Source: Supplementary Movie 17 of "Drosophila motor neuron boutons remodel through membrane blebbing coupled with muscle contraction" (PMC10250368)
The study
The authors film neuromuscular junctions in live, partly dissected, unanaesthetised third-instar Drosophila larvae, usually after high-potassium stimulation. They ask how motor neurons add new boutons (rounded swellings of the nerve terminal) and how these change shape, following the membrane, F-actin and non-muscle myosin II.

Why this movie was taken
It is one of the live examples following a bouton together with myosin II. Left panel, labelled Membrane: neuronal mCherry (DVGlut-LexA), described in the paper as cytosolic, so it shows neuron shape. Right panel, labelled Myosin II: GFP-tagged Sqh, the myosin regulatory light chain, in a sqh-null background. This tag is not restricted to neurons; the paper also reports myosin II in muscle and trachea. Spinning disk confocal, shown as projections; muscle contractions can shift the field. Printed clock 00:00 to 65:52, apparently min:s, 305 frames (about 13 s apart if evenly spaced). No scale bar; stimulation is likely but not stated for this movie.

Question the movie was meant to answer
How do the shape of the bouton and the distribution of myosin II behave over time, and are they related?

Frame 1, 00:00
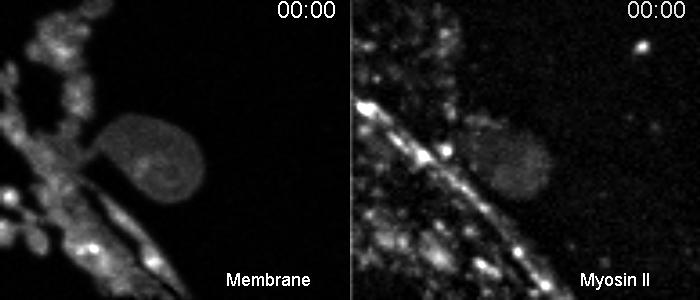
A motor neuron terminal is carrying one large, smooth bouton on a narrow neck, and at this moment most of the bouton's myosin II appears to be spread through its interior rather than gathered at its edge. The motor axon branches over the larval body-wall muscle as strings of boutons, swellings that normally hold the synaptic vesicles and release glutamate to drive contraction. New boutons can be added within minutes of strong activity, which requires the terminal to push out membrane and cytoplasm. Non-muscle myosin II is found on both the neuronal and the muscle side of this synapse (PMC2853426). It pulls on actin filaments, so in the neuron's cortex it could squeeze and reshape a bouton, while in the muscle it could change how firmly the terminal is confined.

The bouton is already swollen at the start, so its emergence was not recorded. Its cytosolic mCherry is dimmer than in the branch's own boutons and about equal to the shaft beside the neck, so it is probably shallow or filled with dilute cytoplasm; a lack of organelles would make a cytosolic marker brighter, not dimmer. A brighter rounded structure lies inside toward the far end. Sqh-GFP forms a faint haze, slightly stronger in that far half, plus small patches on the near margin and a bright spot by the neck. The intense myosin line along the neighbouring process may be muscle or another tissue, since the tag is not neuron-specific. The test is whether myosin redistributes as the bouton changes shape.

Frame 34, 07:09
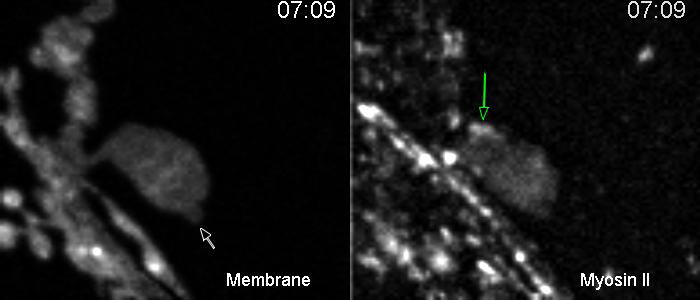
The bouton is starting to push out a small secondary bulge from its far end, while myosin II condenses on the opposite side, near the neck. The loose Sqh-GFP patches on that shoulder merge into a more continuous band by about 02:23. The bulge first shows as a slight corner near 03:28, then becomes a blunt, mCherry-filled nub by 04:46 that persists and broadens slightly to 07:09. Myosin forms no comparable patch at the nub, where only the interior haze is visible.

This arrangement fits bleb-like growth: actomyosin tension at one pole could raise internal pressure and drive cytoplasm out where the cortex is weaker or less attached. The order supports that idea but does not prove it, since the patch was partly present at the start, and actin polymerisation or pulling by the muscle could also form the nub. In other cells, single blebs usually inflate within about a minute, so this slower growth may reflect confinement. The rounded internal structure has lost its distinct outline, perhaps through mixing of the contents or a focus shift.

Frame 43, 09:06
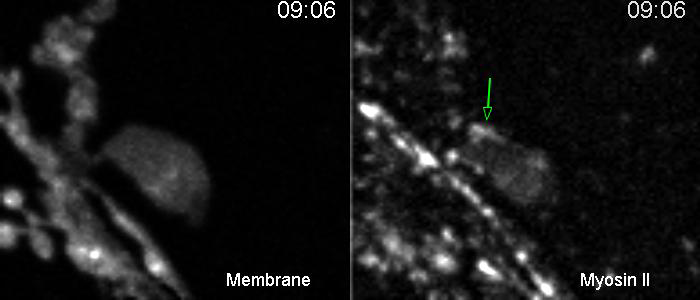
The bouton holds its new shape over these two minutes: the far-end bulge neither inflates further nor retracts, and the myosin II band stays on the opposite shoulder near the neck. The nub stays filled with mCherry, and by 09:06 the indentation beside it has softened, so it reads as a tapered corner continuous with the bouton. Persistence of both features fits sustained cortical tension at one pole holding displaced cytoplasm at the other. It does not show that myosin drives the bulge, since the band did not clearly strengthen while the bulge stalled. A stiffening cortex or confinement by the muscle could equally be holding it.

Between 08:40 and 09:06, Sqh-GFP drops sharply in the spot by the neck and weakens in the bouton's interior, leaving faint patches along the margins. Puncta outside the bouton dim too and the nub blurs, so a small focus shift is more likely than myosin disassembly; whether myosin is really moving to the cortex needs later frames.

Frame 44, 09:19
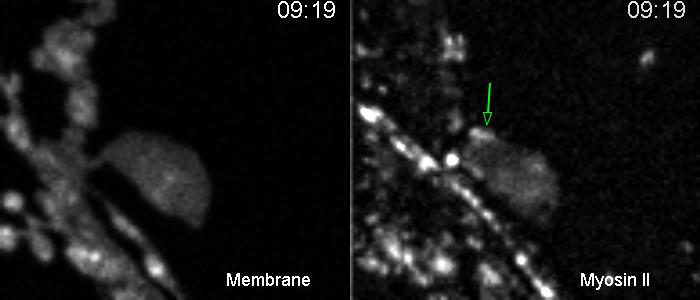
The bouton keeps its shape and its myosin arrangement over these 13 seconds, and the apparent loss of myosin at 09:06 is undone. The Sqh-GFP spot by the neck is bright again and the haze in the far half returns, while the outline of the far-end corner sharpens in the mCherry channel. Some puncta outside the bouton brighten and others fade, as expected when the tissue moves slightly through focus. This strengthens the earlier reading: the dip was probably optical, not disassembly of myosin filaments or a shift of myosin to the cortex.

Myosin II still forms a short band on the shoulder near the neck; it looks a little more compact, but no more than frame-to-frame flicker would explain. The far corner contains only diffuse Sqh-GFP, with no distinct cortical band. The bouton therefore remains polarised, but with neither shape nor myosin clearly changing, this interval cannot show whether contraction at the shoulder sustains the bulge.

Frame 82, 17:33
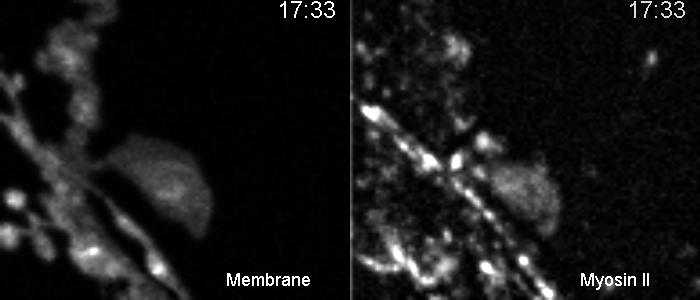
The bouton is becoming more polarised: myosin II gathers into a tight focus on the shoulder near the neck, while the opposite end grows slowly into a longer, more pointed tip. The flat Sqh-GFP band rounds up from about 12:08 and is a bright, compact spot by 14:44, which persists to 17:33. Over the same minutes the shoulder sharpens into a corner, the outline beyond it flattens, and the far tip lengthens slightly.

The diffuse Sqh-GFP also withdraws from the near half and concentrates in the far half, now reaching into the tip. mCherry still fills the near half, so that side has not emptied; local myosin may have been drawn into the cortical focus, or the near half may have thinned. Contraction at the shoulder pushing cytoplasm toward the far end would explain both changes. Because they develop together, however, the order does not establish cause, and traction from the muscle could also stretch the bouton.

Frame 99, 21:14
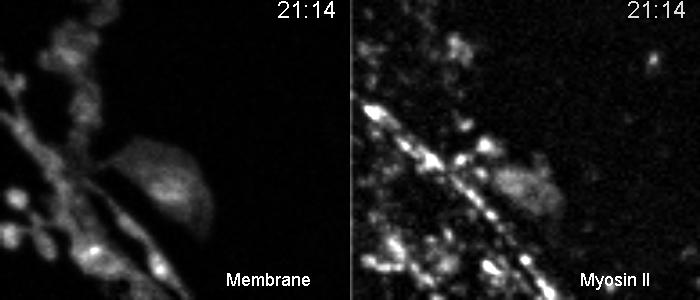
The bouton gathers mCherry into a compact core in its middle, while its pointed tip fades and the shoulder myosin focus grows slightly stronger. Sqh-GFP still fills the tip at 18:12 and 18:51, fades there from about 19:30, and is less than half as bright by 20:35 to 21:14. The mCherry tip also dims, though less, and its faint outline shows that it has not fully retracted.

At 21:14 the neck spot and the parent branch beside the neck dim as well, as at 09:06. Loss of both labels at both ends makes tilt or a focus change the likeliest cause of the fading tip, rather than cytoplasm draining out or myosin leaving.

The core behaves differently: it brightens steadily over several minutes while the parent branch does not, and the dimmer near half takes up a growing share of the bouton. Cytoplasm is therefore probably thickening or concentrating in the middle as the near half becomes relatively thin. The myosin focus on the shoulder gains roughly 15%, so cortical myosin and this internal compaction rise together, but the order does not show that one causes the other.

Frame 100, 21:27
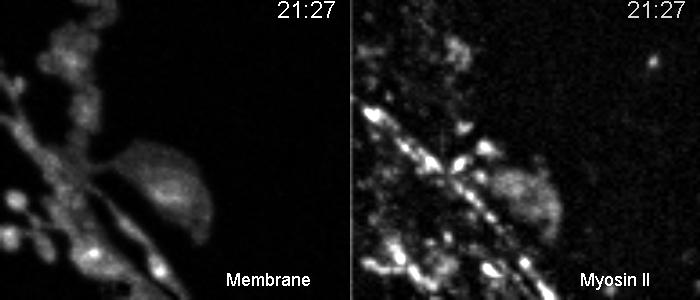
The bouton still has its full, pointed tip, and that tip contains myosin II, so the fading up to 21:14 was largely the tip leaving the imaged depth. Within 13 seconds mCherry again outlines a sharp tip, Sqh-GFP reappears there and along the adjoining outer margin, and the myosin spot at the neck brightens. Cytoplasm could flow back into the tip this quickly, but simultaneous recovery at opposite ends of the bouton, as at 09:19, fits a small tissue movement or refocusing better.

The bright mCherry core in the bouton's middle persists through this recovery, so the compaction there is probably real rather than a product of the same drift. The myosin focus on the shoulder is essentially unchanged, so the bouton remains polarised. The signal along the outer margin could be cortical myosin beginning to gather, but a single frame cannot separate that from cytoplasmic haze returning to focus.

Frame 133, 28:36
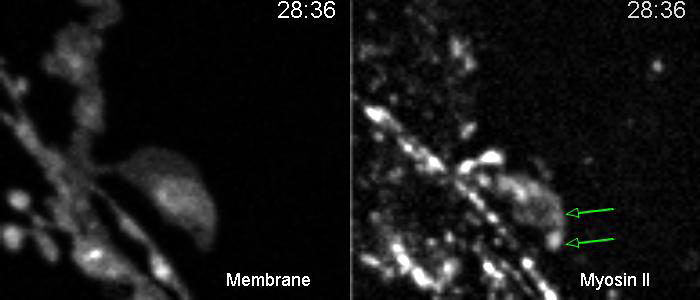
The bouton is assembling myosin II at its far end while its outline narrows slowly, losing about a tenth of its projected area. Sqh-GFP strengthens along the outer margin by 23:50, and a distinct patch in the tip, clear from 25:08, persists and is brightest at 28:36; the authors' arrows mark both sites. This lasting signal supports the option left open at 21:27, that myosin was beginning to gather at the cortex there. Near the base, the neck spot and shoulder focus draw together and become joined by a band: they lay about a third of a bouton length apart at 00:00 and about a fifth by now. Contraction of the cortex between them could do this, though rotation could shorten the gap too.

Inside, Sqh-GFP becomes patchier, and mCherry separates into a dim near half and a bright far half, where a rounded structure is briefly ring-like around 23:50 to 25:08. Cytoplasm may be shifting toward the far half, though tilt could contribute.

In blebs of other cells, a cortex re-forms after expansion and is thought to drive retraction within 1 to 2 minutes (PMC4632591). The tip has not retracted here, so the new myosin could be stabilising it, or tension may still be building. Muscle myosin pressed against the margin remains possible.

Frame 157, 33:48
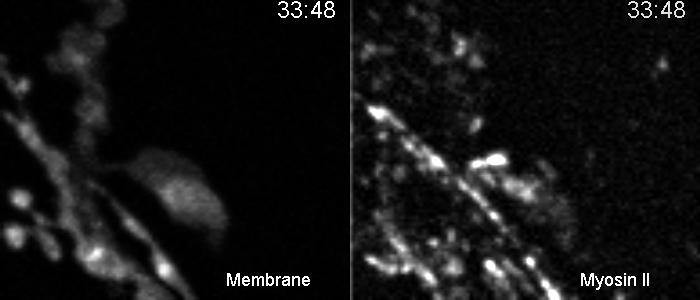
The bouton keeps myosin II at its far end for several minutes, and then that end sinks out of focus. The Sqh-GFP patch in the tip and the band along the outer margin persist to 31:12, weaken by 32:04, are about half as bright by 32:56 and only a faint haze at 33:48. mCherry in the tip falls over the same minutes, by about 40% at 32:56 and half by 33:48, and the parent branch loses over a quarter, while the bouton's core and shoulder focus hold. Parallel loss of both labels at the tip, with the branch dimming too, fits a tilt better than filament disassembly; myosin falls somewhat further than mCherry, so some real loss is not excluded.

Until the fade the tip shifts slightly outward and does not retract, so the patch seen at 28:36 did not drive prompt retraction.

At the base, the neck spot has slid closer still to the shoulder focus, to about a seventh of a bouton length, and the thin neck is about twice as long as at 09:19. Myosin may be gathering in the bouton's base and drawing it into a narrower end, although a bouton swinging away from its branch would also expose more neck.

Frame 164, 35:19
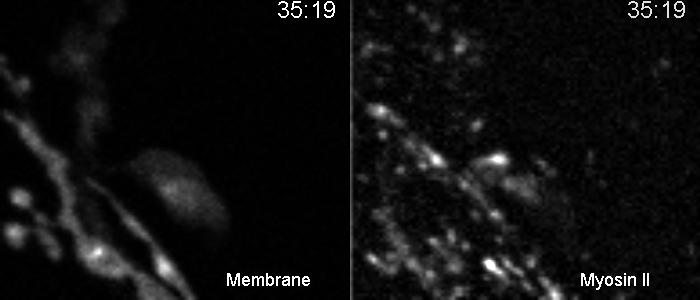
The bouton shows no clear remodelling in these 90 seconds: its main body keeps an elongated outline, and its tip has faded too far to judge. Sqh-GFP fades gradually across the bouton's interior, but also in the neighbouring process and in puncta outside it, while mCherry dims in the bouton, its neck and especially the parent branch. Nearby thin processes dim much less in mCherry, so the tissue is probably drifting or tilting out of focus rather than myosin filaments disassembling everywhere.

The shoulder focus is the most persistent myosin II in the bouton. Its extension toward the neck fades more, leaving a compact spot with a faint tail by 35:19. Myosin could be drawing into that focus, but the spot does not brighten and the neck blurs at the same time.

The far end shows almost no myosin, but it shows almost no mCherry either, so neither the state of its cortex nor any expansion or retraction can be read until focus recovers.

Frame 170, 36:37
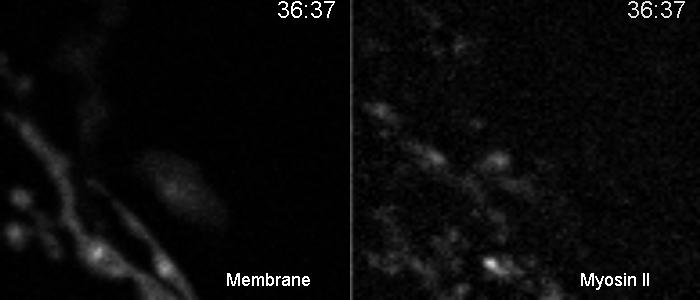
The bouton shows no remodelling that can be separated from the tissue sinking further out of focus. Sqh-GFP fades steadily over these 78 seconds in the shoulder focus, the bouton's interior, the neighbouring process and the puncta outside it. mCherry fades as well, now including the thin processes that had held up better at 35:19. Dimming shared by neuron and surroundings, with fine puncta blurring together, fits continued drift; bleaching alone would not blur them, and a sudden loss of myosin filaments would not dim mCherry.

Within those limits, the bouton keeps its elongated outline and position beside the branch, without obvious swelling or retraction. The shoulder remains its most visible myosin II site, but the focus softens into a rounder patch as its tail toward the neck fades. That gives no support to the idea that myosin was being drawn into it. The far end is too faint to say whether its cortical myosin was really lost after 31:12, so that question stays open.

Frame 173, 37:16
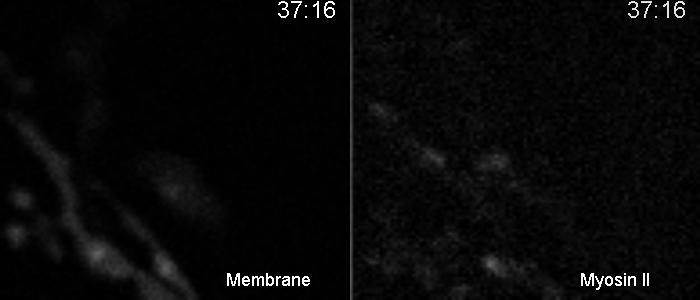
The bouton shows no remodelling in these 39 seconds that can be told apart from continued loss of focus. Its elongated mCherry outline stays in place beside the branch, neither swelling nor rounding up, though its margins and tip are now too soft to reveal small changes.

Sqh-GFP fades step by step in the shoulder focus, which flattens into a faint, wider patch by 37:16. The neighbouring process and the puncta outside the bouton fade over the same frames, and the thin neuronal processes blur in mCherry. A contractile focus that was coming apart should dim ahead of its surroundings, and this one does not, so the fade is weak evidence for myosin filament disassembly or relaxing tension. Some real loss could still be hidden within the shared dimming.

The shoulder is still the only distinct myosin II site in the bouton. Whether the far-end cortex lost its myosin after 31:12 cannot be judged until focus recovers.

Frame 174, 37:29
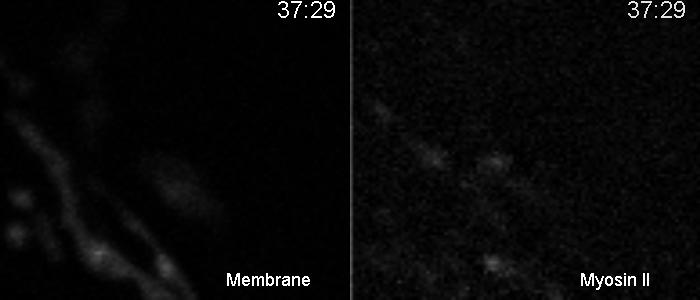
The bouton shows no resolvable remodelling in these 13 seconds. It keeps its elongated outline and its place beside the branch, with no sign of rounding up, detaching or swelling. mCherry dims again in the branch and its neighbouring processes, and somewhat more in the bouton. A bouton sitting at a different depth from the branch would lose signal this way as the tissue drifts, so this is not good evidence of cytoplasm draining through the neck.

Myosin II still marks the shoulder as a small focus, with a faint streak of Sqh-GFP running from it into the bouton. That focus holds at least as well as the neighbouring process and the puncta outside, so the bouton's near-end polarity probably survives, and nothing suggests that its actomyosin focus has dispersed. The far end has no patch above the noise, but its mCherry is also very weak, so whether myosin left that cortex after 31:12 remains untestable here.

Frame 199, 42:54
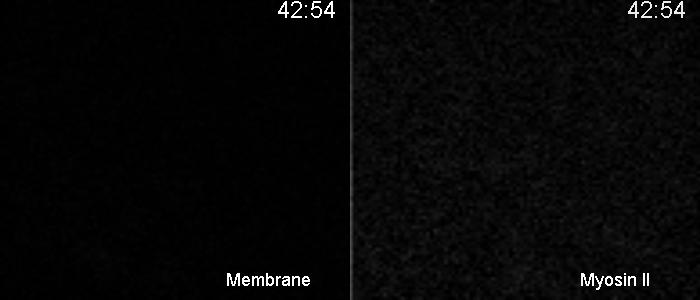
The bouton gives no readable account of its shape or its myosin II by 42:54, because neuron and surroundings have faded almost to noise together. While its outline can be followed, to about 41:10, the bouton stays an elongated body beside the branch, with no sign of rounding up, detaching or bursting, and a trace of its core lasts to about 42:28. The brightest varicosity of the branch simply stays above the noise most clearly.

Sqh-GFP still marks the shoulder at 38:21, but by 39:13 only a trace and a faint streak remain, and from 40:18 no site is distinct. Myosin disappears before mCherry probably because it was dimmer to begin with, so this order is not evidence that its filaments disassembled first. Neuronal lysis could empty mCherry from the cell, but would not explain the matching loss of Sqh-GFP puncta outside it. Continued drift out of focus fits best, perhaps with some bleaching; recovery after refocusing would distinguish them. Whether the far-end cortex lost myosin after 31:12 remains open.

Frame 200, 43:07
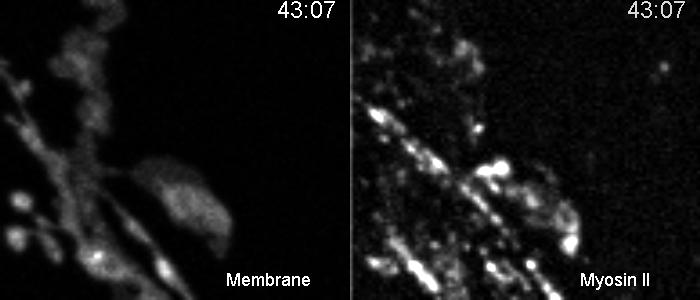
The bouton has survived the dark interval intact, and it carries strong myosin II at both ends. Neuron and surrounding puncta all return within 13 seconds, far too fast for new protein or wholesale filament assembly, so the long fade was mainly loss of focus, not lysis, bleaching or myosin disassembly.

mCherry shows the bouton still on its thin neck, elongated and ending in a narrow, pointed tip, with a dimmer near half and a fuller far half. The neck spot and shoulder focus, separate before the fade, are now fused into one intense two-lobed focus at the bouton's base, completing the convergence seen earlier. Sqh-GFP also forms a compact patch in the tip, with weaker clumps between. The tip patch lies where mCherry is relatively weak, so it is real enrichment rather than thicker cytoplasm, probably cortical, though adjacent muscle myosin is not excluded.

The tip patch is also clearly brighter than before the fade, so its myosin probably kept accumulating while out of view, although loss and reassembly during those minutes remains possible. With myosin at both poles, the tip has persisted rather than promptly retracting, which fits cortical stabilisation but does not prove it.

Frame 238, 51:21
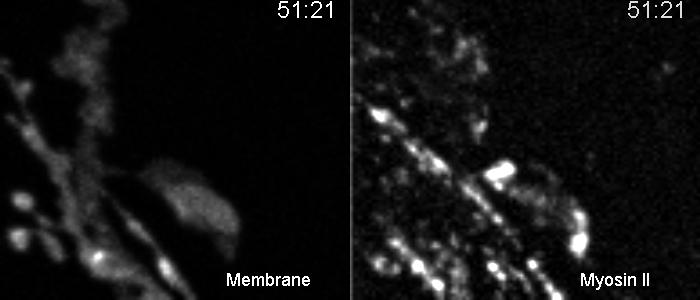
The bouton is concentrating myosin II at its far-end cortex while its interior loses it, yet the tip does not retract. Until 47:14 Sqh-GFP forms a small ring beside the outer margin, perhaps around an internal structure. From 48:32 the ring's inner side fades and its outer side thickens into a band joined to the tip patch, which also enlarges. The clumps in the bouton's middle weaken, while the shoulder focus remains intense, its two lobes now forming a short rod.

Loss inside with gain at the margin fits recruitment of filaments to the cortex better than a uniform focus change, although tilt could exaggerate it.

Between 47:14 and 48:32 the whole bouton shifts slightly away from its parent branch, which hardly moves. Because both ends shift together, this looks like swinging or pulling on the neck rather than growth. The tapered, slightly hooked tip then holds its shape, favouring cortical myosin that stabilises the extension over prompt retraction, though force was not measured.

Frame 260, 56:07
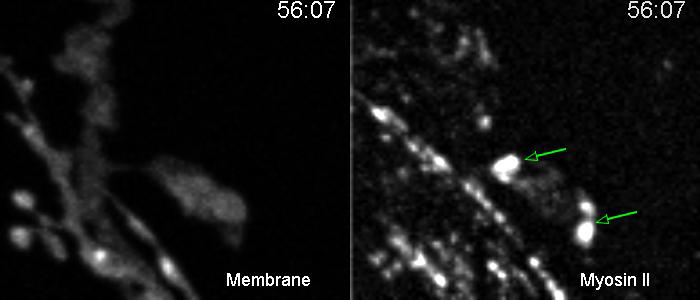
The bouton is sorting its far-end myosin II into two separate foci as that end changes from a smooth taper into a blunt lobe with a small, dim nub. The Sqh-GFP band along the outer margin thins near the tip from about 52:52. By 54:36 it has become a compact spot near the lobe's corner, distinct from the brighter patch in the nub. Filaments probably coalesce by pulling on shared actin, as contractile networks do elsewhere. The step in the mCherry outline sharpens over the same minutes, so local contraction could be shaping it, though cause and order are unresolved.

At the base, the shoulder rod rounds up slightly while the dim near half of the bouton shrinks by over a third. The bright far half keeps its area and nearly its brightness, so the bouton looks more even because its thin part is being drawn in, not because the far half empties. Myosin at the shoulder sits where that part is disappearing, although rotation could also hide it.

The bouton moves slightly farther from the branch on a more exposed neck, but its two myosin poles stay about equally far apart. Myosin at both ends is therefore not visibly shortening the bouton along its length; it narrows instead, and the tip is reshaped rather than retracted.

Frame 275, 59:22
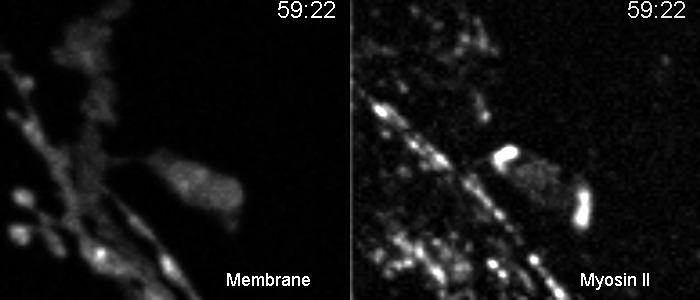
The bouton is drawing its two far-end myosin II foci together into one continuous cortical rod, and its far end is starting to pull in. The foci stay distinct to 58:17 while the gap between them narrows, are bridged by 58:56 and are nearly fused at 59:22. Meanwhile the mCherry nub shortens slightly and tucks closer to the blunt lobe. Filaments pulling on shared actin would bring the foci together and shorten the cortex between them, so this is the movie's best sign yet that far-end myosin contracts, although force remains unmeasured.

The whole bouton also swings a little on its neck while the parent branch stays still, and the tip moves more than the shoulder. Rotation could therefore exaggerate the shortening and the fusion. The shoulder focus stays intense, bending slightly along the near margin, and a weak interior haze persists.

This revises the 56:07 note: the separation into two foci was temporary, and modest tip retraction may now be beginning.

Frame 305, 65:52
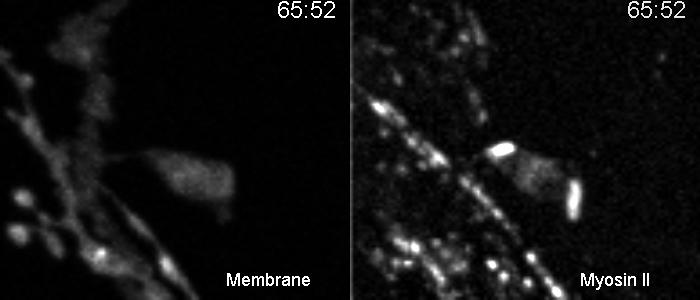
The bouton's myosin II is settling into two compact cortical rods, one at each pole, as its outline becomes a wedge with a narrow neck end and a blunt, flattened far face. Between 59:22 and about 62:37 the shoulder focus loses its bent lobe toward the neck and straightens, while the fused far-end rod becomes more even and slimmer; both then hold to 65:52. Filaments pulling on shared actin could compact and align this way, much as myosin gathers cortical actin into bundles in other cells (PMC7877910), and tension along the far rod could flatten that face, although rotation could make both look straighter.

The poles end about 8% closer together and the bouton's projected area falls by a similar amount, so the retraction suggested at 59:22 has gone a little further. The bouton also swings slightly on its neck, which could account for part of this, and a small, dim mCherry nub persists beside the lobe.

Across the movie the bouton's projected area falls by about half, while its bright core survives and it stays attached. Cortical myosin therefore accompanies both local reshaping and overall compaction. That supports a relation between myosin and shape, but without perturbing myosin or measuring force, the movie cannot show that myosin causes it.

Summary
A motor neuron terminal extends cytoplasm into boutons, and cortical actomyosin can set their shape by pulling on the actin under the membrane. The bouton here is already swollen, smooth and rounded at 00:00, with mostly diffuse Sqh-GFP, patches on the near margin and a spot by the neck. Between about 03:28 and 07:09 it pushes out a small far-end nub while myosin II condenses on the opposite shoulder; that myosin becomes a compact focus by 14:44 as the tip lengthens. From then on the bouton separates into a dim, myosin-poor near half and a bright far core. The neck spot and shoulder focus draw steadily together and are one two-lobed focus by 43:07, while the neck lengthens. Myosin also gathers at the far end from about 23:50 to 28:36 and is stronger still at 43:07. The fading from about 32:04 to 42:54 is mainly loss of focus, because neuron and surroundings recover together. From 48:32 the interior signal weakens as the far margin strengthens, and the dim near half is drawn in. The far myosin splits into two foci by 54:36, rejoins by 59:22 and settles into a rod, leaving a wedge-shaped bouton of about half its starting projected area, on a thin neck, with a rod at each pole, at 65:52.

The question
The movie answers this partly. The bouton changes from rounded (00:00) to tapered (17:33, 43:07) to wedge-shaped (65:52) and compacts throughout, while its myosin II goes from largely diffuse to two cortical rods. The two are related in place and time: the shoulder sharpens where myosin condenses (12:08 to 17:33), the near half beside the shoulder focus shrinks away (43:07 to 65:52), and the far end becomes blunt and flat where myosin coalesces (54:36 to 65:52). Myosin accumulation does not simply mean retraction: the poles stay equally far apart from 43:07 to 56:07 with strong myosin present, then close by only about a tenth. Cause is unresolved: the order is ambiguous, focus loss hides about ten minutes, rotation can alter outlines, and Sqh-GFP could include muscle myosin, which is present at this synapse (PMC2853426). One bouton cannot show how general this is.

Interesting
1. The bouton's projected area halves, yet its mCherry per area stays level while nearby processes fade by about 40%, so it ends brighter than the branch beside it. It may be losing water, or folding the same cytoplasm into a thicker body. Confidence is moderate for the compaction and low for the cause, because rotation and focus confound brightness. Volumetric imaging with a membrane marker and a cytosolic volume marker would test it.

2. The bouton's neck becomes several times longer and thinner, yet the bouton stays attached. The neck could be under tension and might restrict exchange with the branch; immature boutons can detach from the arbor and be cleared (PMC2724735), so this might be a step toward shedding, although no detachment is seen. I am confident that more neck is exposed, but not why. Laser-cutting the neck would reveal recoil, and photobleaching the bouton would measure exchange.

3. Myosin II settles at two opposite poles rather than around the whole cortex, each built by merging foci: neck spot with shoulder focus at the base, and two foci at the far end. These sites could be anchored to adhesions or matrix, or be self-organised actin bundles, as myosin makes from the cortex of other cells (PMC7877910). The pattern is clear; the mechanism is a guess. Neuron-only tagged Sqh with actin and integrin markers would show the location, and acute myosin inhibition or ablation of one rod would test tension.

